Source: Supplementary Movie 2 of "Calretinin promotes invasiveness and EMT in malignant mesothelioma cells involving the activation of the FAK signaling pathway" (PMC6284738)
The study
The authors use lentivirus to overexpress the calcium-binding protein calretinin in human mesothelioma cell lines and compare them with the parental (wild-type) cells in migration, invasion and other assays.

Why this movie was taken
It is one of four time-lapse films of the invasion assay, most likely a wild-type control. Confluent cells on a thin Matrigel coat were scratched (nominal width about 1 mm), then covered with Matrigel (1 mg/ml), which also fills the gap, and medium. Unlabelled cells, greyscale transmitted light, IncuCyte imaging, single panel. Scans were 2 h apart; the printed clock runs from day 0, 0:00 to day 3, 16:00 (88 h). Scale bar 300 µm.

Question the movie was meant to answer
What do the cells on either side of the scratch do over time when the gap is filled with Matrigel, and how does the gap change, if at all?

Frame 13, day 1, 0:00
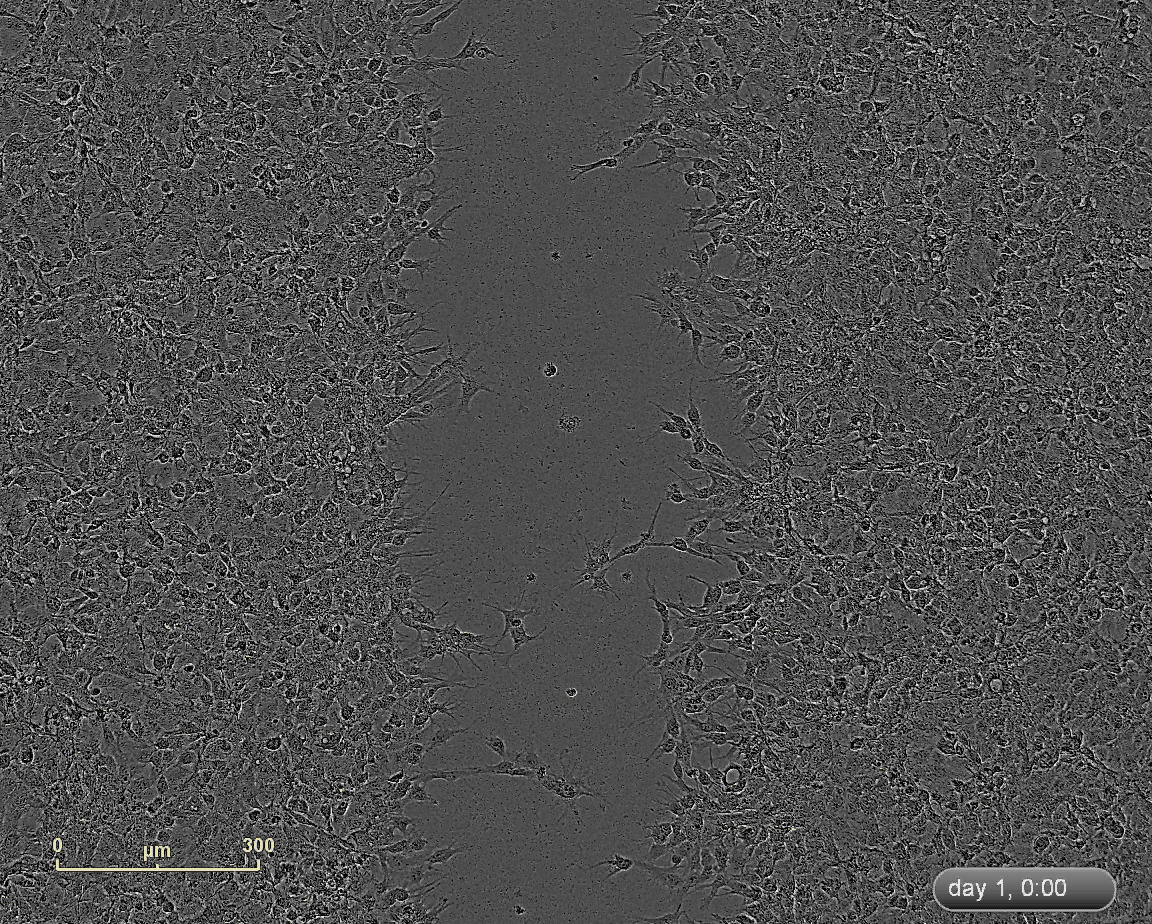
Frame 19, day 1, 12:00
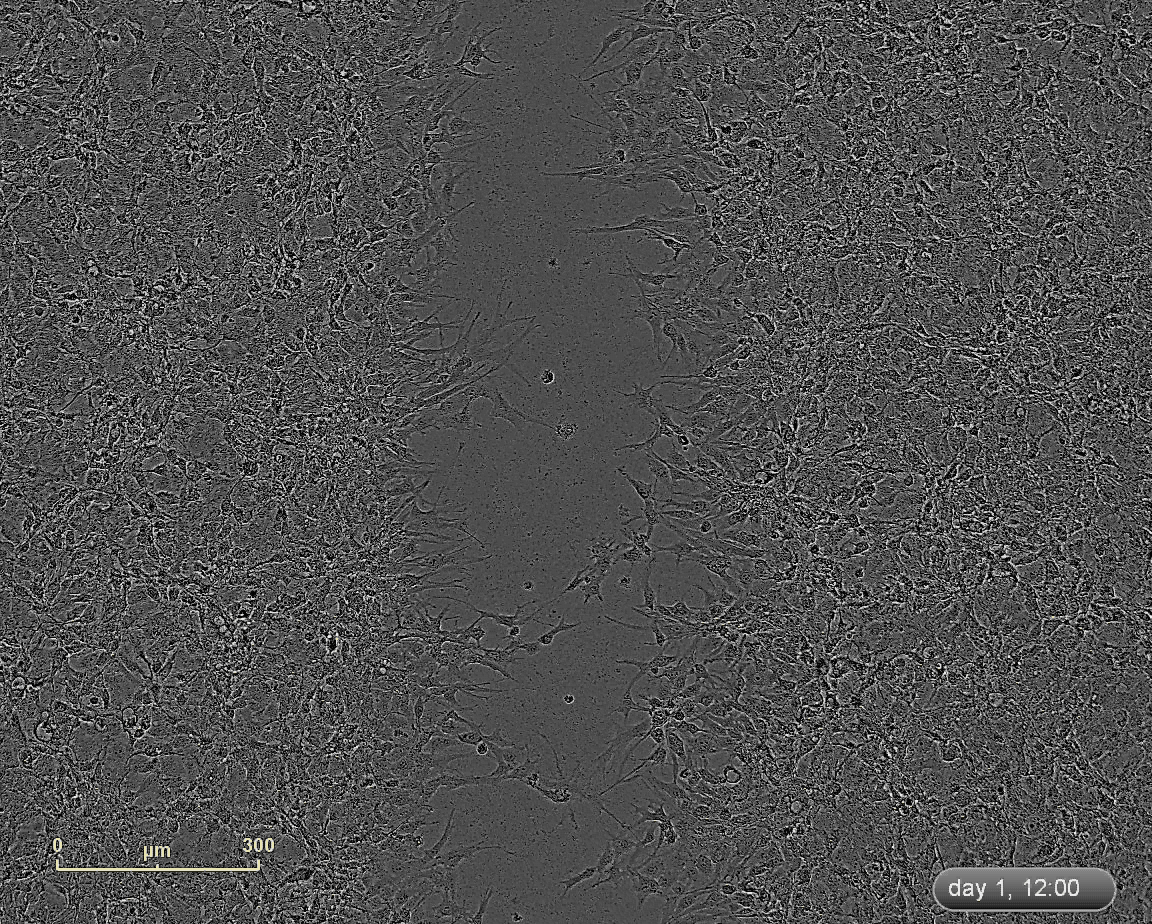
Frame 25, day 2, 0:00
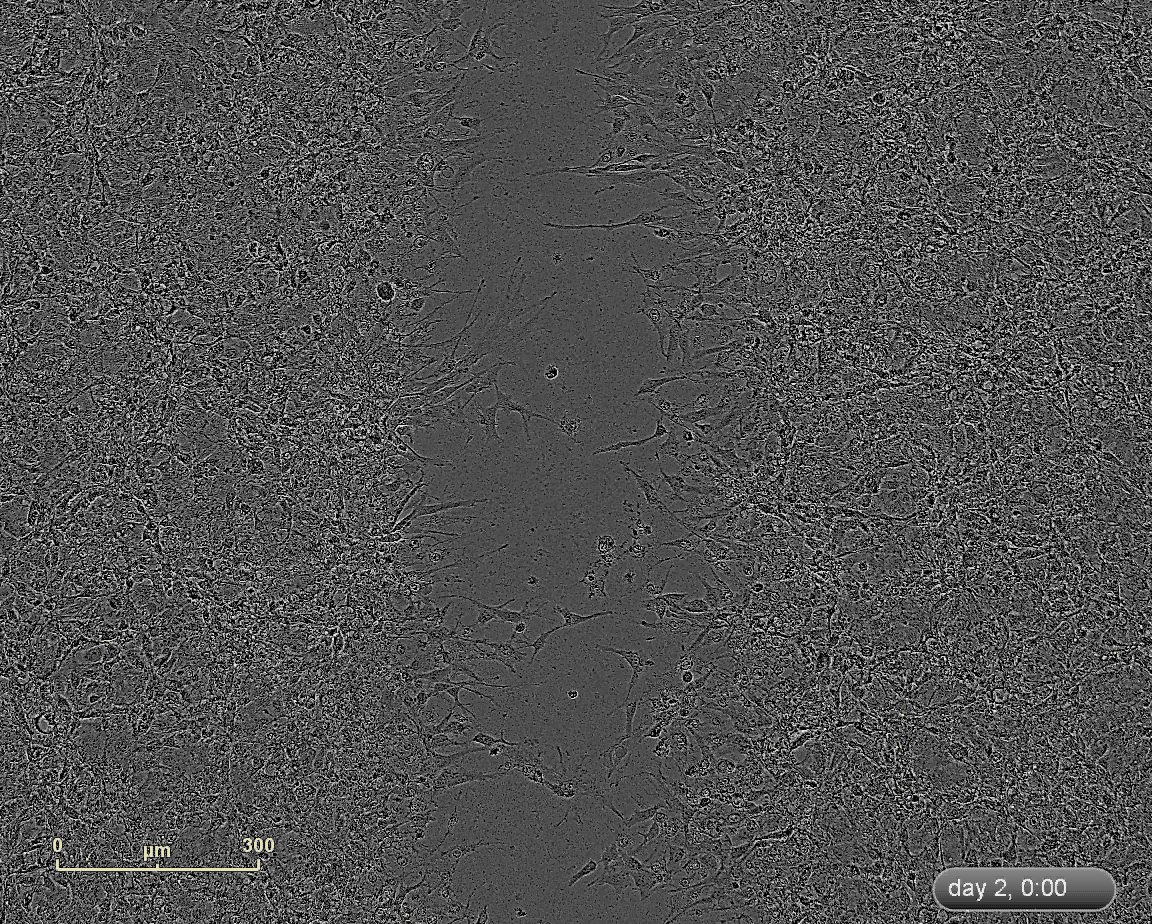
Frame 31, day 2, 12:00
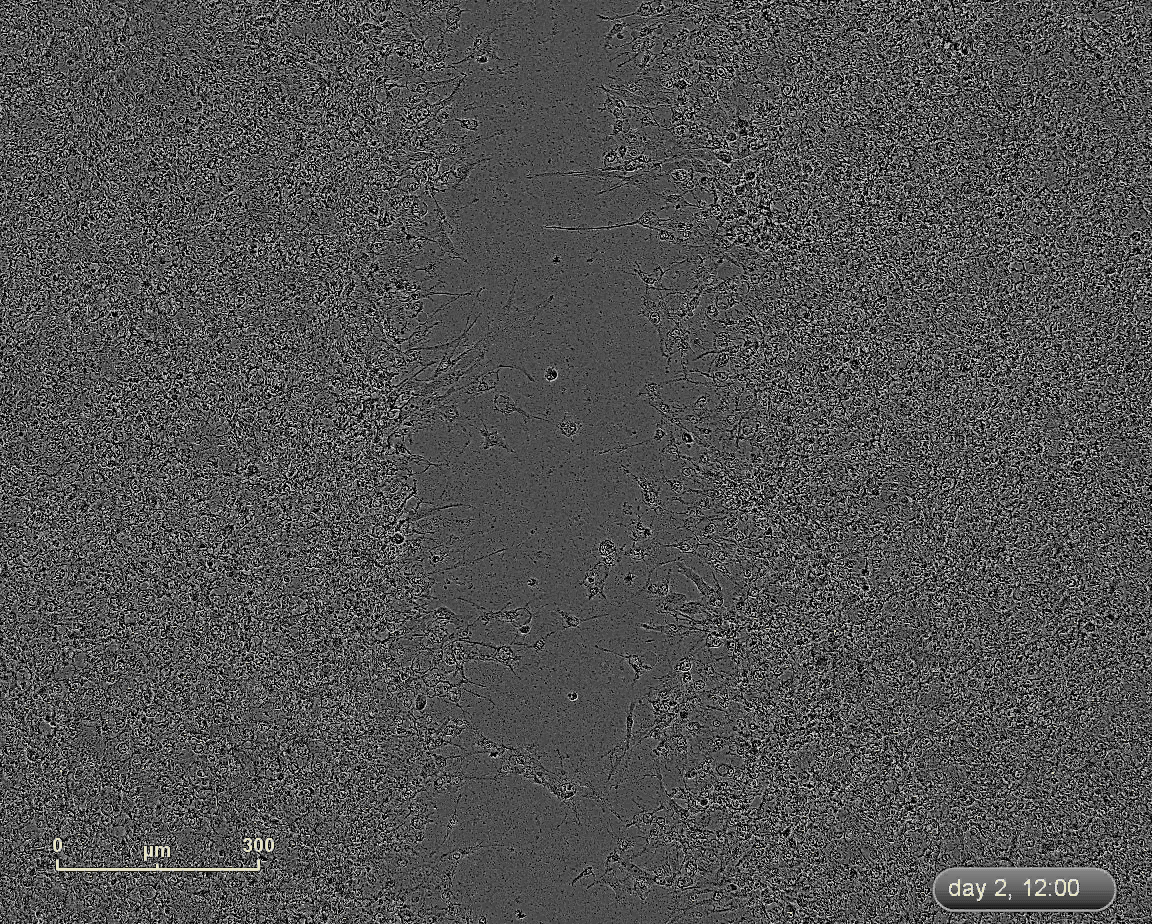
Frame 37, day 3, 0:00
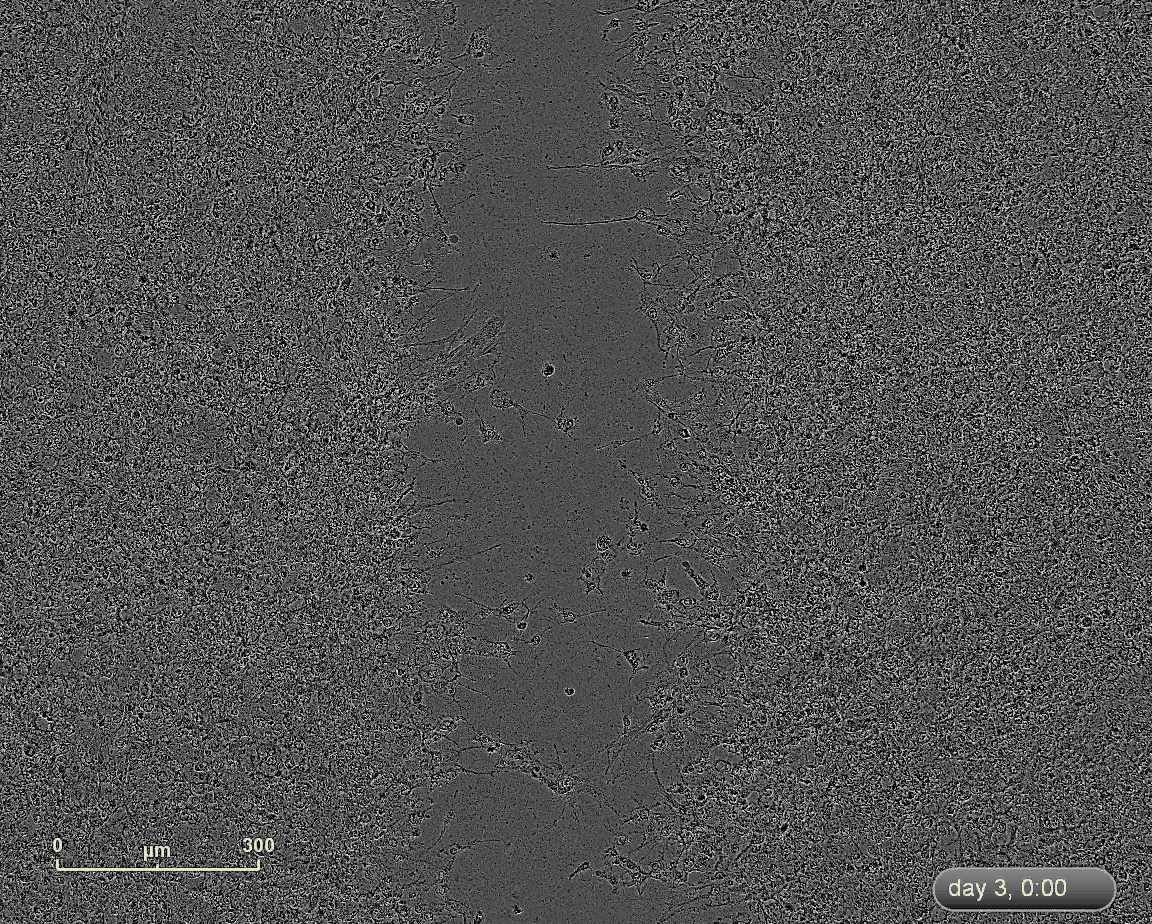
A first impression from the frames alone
The interior turns granular within a few hours while front cells keep their outlines longer. Seen: at frames 24-25 the faster sheet is still an interwoven spindle-cell layer. At frame 26 it is partly granular, with cells toward the gap still recognisable, and by frames 27-28 the interior is almost uniformly granular. Margin spindle cells stay sharp through about frames 27-29 and look shrunken by frames 31-33. The gap stays clean, so the grains are cell-associated and not a precipitate spread through the medium. Inference: the collapse may run from crowded interior to less crowded front, which fits local oxygen, glucose or acid stress better than an instantaneous toxic event. A focus shift alone would not easily leave front cells sharp, although sheet thickness could still contribute. The speed suggests that a threshold was crossed.

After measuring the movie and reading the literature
Control cell sheet collapses together around 50 hours
In one film of an invasion assay, the sheet of unmodified mesothelioma cells breaks down at about 50 hours into still, granular remains within two to four hours and at nearly the same time at every depth, while some but not all cells at the wound edge hold their shape a few hours longer.

No viability, oxygen, pH or refeeding test exists for this film, so death is inferred and its cause untested. What could be tested, timing against depth, came out against the proposed inward-to-outward order within the sheet.

At 48-50 hours the unmodified mesothelioma sheet stops looking like cells. Frame 25 still shows spindles and flat islands; by frames 26-27 almost everything is grainy. Texture and orientation measures step down and never recover. Motion had slowed for a day, and after frame 30 the same grains stay in place: patches 12 hours apart correlate at 0.59-0.75, against about 0.2 before and a null of 0.10. The texture ratio alone is not proof: it also falls in gap columns and dips and recovers at an interruption in Movie 1. Permanence, immobility and lost outlines carry the claim.

Half of the first reader's account holds. At least six edge or gap cells, picked by eye, are extended at frame 26 and shrink later. But a few edge cells retract by frame 25, and about three in one gap cluster were granular before the interior. In all eight depth bins from 120 to 600 um the half-change lies within 0.3 frame, about 35 minutes; dense blocks lead sparse ones by only about 0.3 hour, with overlapping intervals. A left-hand band 80-120 um in dips one scan before the deep interior. So the interior goes nearly together, and the edge delay is patchy.

The simplest account is a shared limit in a dense culture with 150 ul over the cells; oxygen shortage under standard medium depth is known in other cell types. A sudden insult near 48 hours remains possible, as does a vertical gradient.

Among the four films, both wild-type films end static and neither calretinin film does, one film per condition. The SPC111 wild-type film stops earlier and gradually. The MSTO calretinin film has an abrupt displacement and renewed motion near 48 hours, perhaps a medium change.

Figure 1D shows this film as MSTO wild-type and Figure 1C plots the plateau; the passages read take it as low invasiveness and do not mention collapse. Late points from this well therefore probably measure a dead layer, though the gap was closing slowly beforehand. This is ordinary culture biology, worth noting as a caution for the assay. Refed wells, several densities and a viability dye at 10-minute scans would decide.

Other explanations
(1) Interior-to-front collapse from lateral oxygen/glucose/acid gradients, about 15%. For: at least 6 edge or gap cells last 2-10 h longer; slight dense-first trend (0.3 h). Against: flat timing in 8 of 8 bins beyond 120 um, left 80-120 um band dips first, about 3 gap cells fail early. A vertical gradient in a multilayer, equal everywhere, is not tested.
(2) Sudden toxic, temperature or handling event near 48 h, about 20%. For: steepness and synchrony. Against: slowing began hours earlier, correlation dips already at 24->25, edge cells fail over about 10 h, no unusual shift at frame 26 (1.8, 1.4 px).
(3) Death wave crossing the field inside one 2 h scan, under 5%: not excluded by the sampling; no directional lag resolved.
(4) Focus or display change as the whole story, about 5%. For: texture ratio falls in gap columns too. Against: no step in gap contrast, 38 h permanence, same grains persist. Sheet thickness may exaggerate graininess.
(5) Living but jammed cells, about 5%. Against: flat islands lost, edge cells shrink to remnants.

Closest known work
Nearest opened: PMC11148168 (opened at passages): standard medium volumes leave cell layers hypoxic, and density raises oxygen use and lactate share, including in 96-well plates. Same: supply limit set by medium depth and density. Differs: mainly adipocytes, no abrupt collapse, no wound edge. PMC4506581 (opened at passages): 96-well ImageLock scratch assay, 100 ul medium, 2 h scans, ended at 46 h; the passages returned do not discuss collapse. PMC7738540 (not opened, abstract opening): acid lowers viability of mammary carcinoma cells. PMC6284738: source. What is left as new: the timing of this collapse in one MSTO wt well and its bearing on the late part of the invasion curve. Five topic searches found no direct match; half the search allowance was unused, so absence is weak.

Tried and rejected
Depth timing after sub-pixel registration gave erratic texture ratios through interpolation blur, so it was repeated with integer shifts; the a check coherence and correlation results, which disagree with each other on edge order, are reported. A first version returned no output. Coherence in narrow depth bins is noisy. Texture tables for later movies were cut off by the print limit. Frame 46 duplicates frame 45.

